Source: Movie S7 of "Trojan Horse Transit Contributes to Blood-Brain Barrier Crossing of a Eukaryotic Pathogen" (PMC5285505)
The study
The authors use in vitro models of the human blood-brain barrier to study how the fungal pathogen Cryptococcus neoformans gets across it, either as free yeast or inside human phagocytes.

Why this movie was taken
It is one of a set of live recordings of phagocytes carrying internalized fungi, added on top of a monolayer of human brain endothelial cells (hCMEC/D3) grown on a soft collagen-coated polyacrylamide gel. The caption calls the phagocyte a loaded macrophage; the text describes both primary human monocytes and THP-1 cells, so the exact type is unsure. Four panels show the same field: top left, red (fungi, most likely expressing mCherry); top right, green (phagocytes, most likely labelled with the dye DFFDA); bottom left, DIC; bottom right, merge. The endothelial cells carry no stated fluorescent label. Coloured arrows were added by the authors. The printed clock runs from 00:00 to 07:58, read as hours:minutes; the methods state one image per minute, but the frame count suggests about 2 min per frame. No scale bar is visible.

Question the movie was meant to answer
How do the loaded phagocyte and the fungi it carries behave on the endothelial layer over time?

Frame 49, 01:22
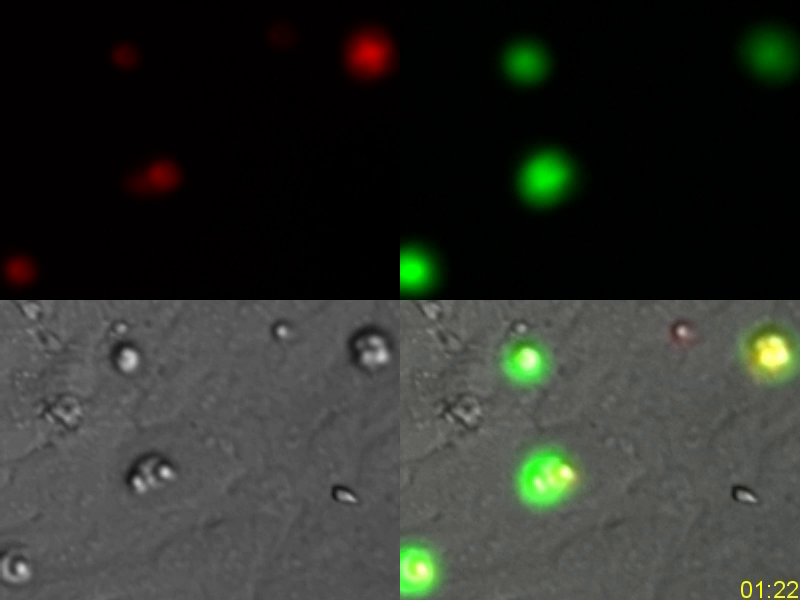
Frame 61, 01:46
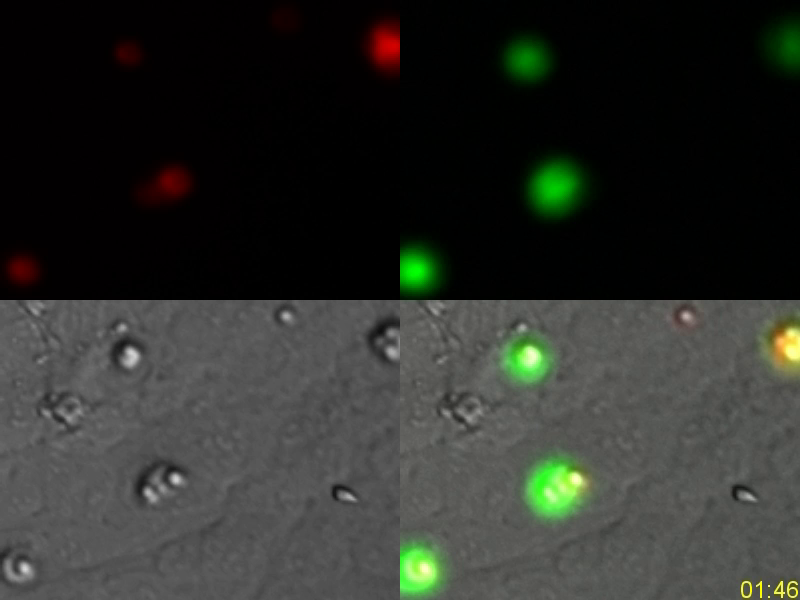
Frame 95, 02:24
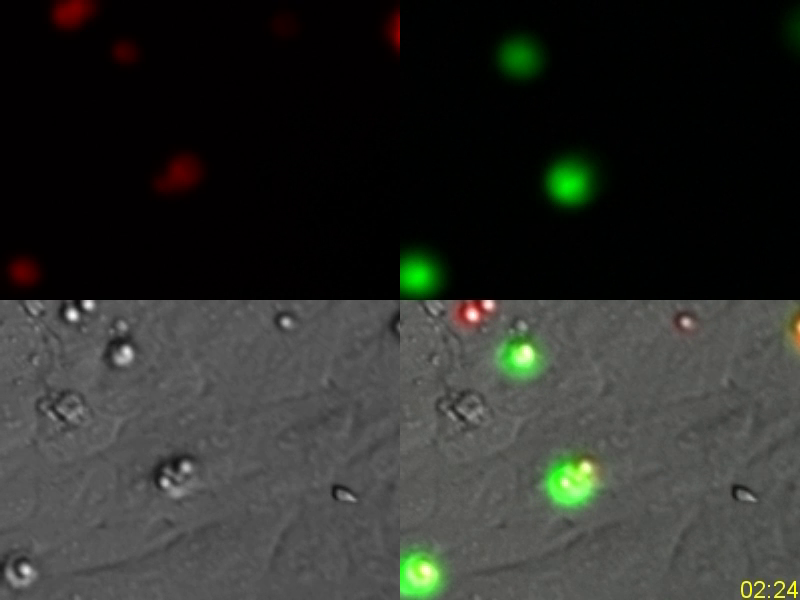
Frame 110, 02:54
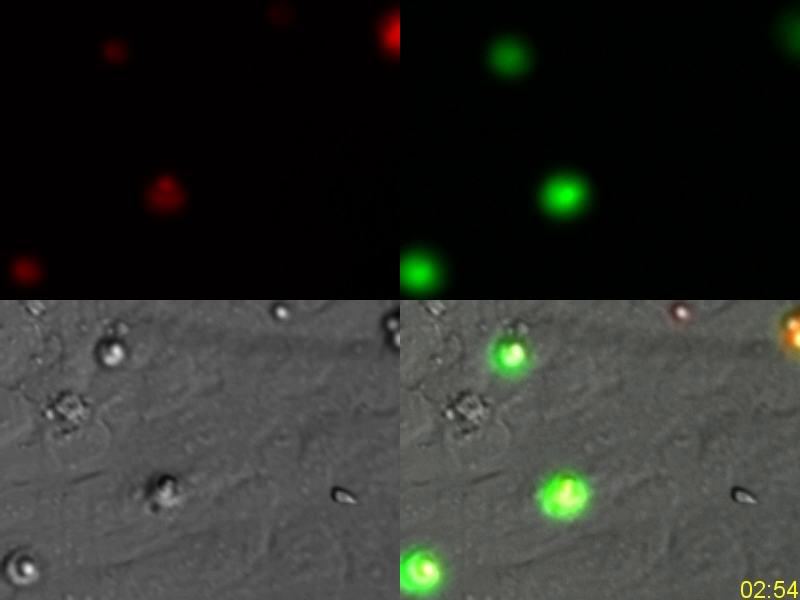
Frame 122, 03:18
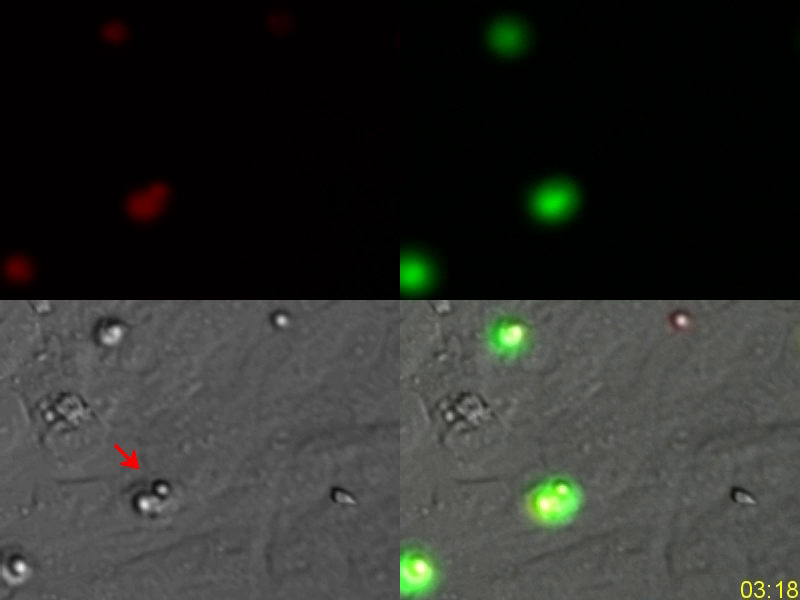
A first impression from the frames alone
One loaded phagocyte compacts within about 25 minutes and stays compact, as expected if it enters the endothelial layer. Seen: from about 02:10 to 02:34 the arrowed cell's DFFDA footprint shrinks and its peak brightens. The change holds for hours. The smaller phagocyte shows no such step, so a field-wide focus or lamp change does not explain it. Known: leukocytes reshape as they pass through endothelium, and the authors' group reports loaded phagocytes crossing through pores. Inference: the cell sinks into or under the layer while still carrying both fungi. It never visibly spreads or forms a lamella first, so this would be crossing without the usual flattened crawling stage. Contraction on top of the layer could look the same.

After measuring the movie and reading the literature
Carrier cell tightens, then stalls while crossing barrier
About ten minutes after the point the authors mark as the start of membrane activity, a fungus-carrying immune cell becomes a tighter, brighter spot; two cells the authors report as crossing fully do the same, but in this one the fungi stay bright, which fits the authors' statement that it started to cross and got stuck.

What cannot be tested comes first: there is no z-stack and no endothelial label, so the host's depth is inferred.

The compaction is real. The arrowed host's half-maximum area falls from 1,192 to 780 px while its peak reaches the display ceiling and total green changes by only 7%, mostly between 02:10 and 02:32. Two other hosts in the field show no such step and DIC sharpness is steady, which excludes a field-wide focus or lamp change.

In S2 and S3, cells the authors report as crossing show the same step after the yellow arrows: 754 to 553 px and 509 to 274 px, with brighter peaks. A strong step occurs in 3 of 3 arrowed hosts and 0 of 4 other single hosts. The cutoff was chosen after seeing the data. A weaker cutoff gives hits outside reported crossings, including in the S2 arrowed host before its arrows. S4-S6 are merged panels and could not be measured.

Entry is not completion. DIC contrast falls and stays low in both full crossings, but in S7 it dips from 180 to 148 and recovers to about 198. The authors use lost refractility as the sign after crossing, and say this host stuck with one fungus above the layer. The reader's 'enters the layer' is therefore likely but partial. 'Under the layer with both fungi' conflicts with the caption. 'Without a flattened stage' cannot be judged, because the green is saturated early and blurred later.

Several results count against a simple reading. Blurring the post-step image by 7.5-8 px recovers about half the difference from the pre-step image, so part of the apparent shrinkage may be the host coming nearer to focus. Against pure focusing, the brighter fungus does not sharpen during the step. The fungi also rotate, so tumbling contributes, though most of the area loss comes first and outlasts it. Rounding on top of the layer remains possible. The S2 control host's DIC contrast drifts down too, from 224 to 197.

The paper already reports this event as a stalled crossing, in 10% of traversals. Figures 5, 6, S2 and S3 do not plot single-host footprint or peak. What remains is a small measurement: compaction in all three arrowed hosts, lasting contrast loss only in the two that crossed. Whether the cargo caused the stall is untested.

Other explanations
1) Contraction or rounding on top of the layer, no entry: 20%. For: DIC contrast recovers; no depth data. Against: the strong step is tied to the arrowed hosts in S2 and S3, 0 of 4 other single hosts.
2) Tumbling, an elongated cell seen end-on: 10% as sole cause, probably a contributor. For: the fungi swing round and superimpose, frames 104-110. Against: 90% of the area change is over by frame 99, and the area stays small after the fungi separate.
3) Lowering toward focus with no change of shape: not separable from entry; counted inside the best explanation. For: conserved total; a 7.5-8 px blur explains about half of the misfit. Against being all: residual 0.09-0.10 versus 0.036, and the brighter fungus did not sharpen during the step (sigma 10.1 at frame 90, 11.3 at frame 100).
4) Lowering or detaching for reasons unrelated to crossing: 4%, untested.
5) Field-wide focus, lamp or bleaching: under 1% in S7. In S3 a later focus shift around frames 225-236 is possible, as the cluster also gives weak hits, but not at the main step, 211-220.

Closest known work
Nearest: PMC5285505 (opened), the same cell and event, described as an attempted and incomplete crossing. Left as new: only the measurement of the green footprint step and its comparison with DIC recovery, in three hosts.
PMC5730104 (opened, passages; same group's review): loaded phagocytes cross by transendothelial pores; no shape measurement in those passages.
PMC8039384 (opened, passages): leukocytes spread, crawl and probe, then endothelial docking cups form; same general sequence, no loaded phagocytes in those passages.
PMC6433661 (abstract opening only): brain endothelial protrusions around crossing tumour cells.
Five searches gave no title or opening on compaction of a loaded phagocyte; the index is limited.

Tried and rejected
Field-wide focus, lamp or bleach change in S7: rejected. Frozen frames as the cause: rejected, the step is in unique frames. Frames 20-30 as a second compaction: rejected, shared by all hosts. Late brightening of one fungus (frames 145-235) as a second drop: not used, the small host's fungus brightens too. Which fungus the red arrow means: undecided, the tip lies between them. Small-host and lower-left area drops later: they reach the field edge and do not brighten. The weak search threshold as a specific marker of crossing: rejected, it gives hits outside crossings; only the stronger threshold separated arrowed from other hosts, and it was set after seeing the data. Pure defocus as the whole step: not sufficient, but it explains about half of the misfit.

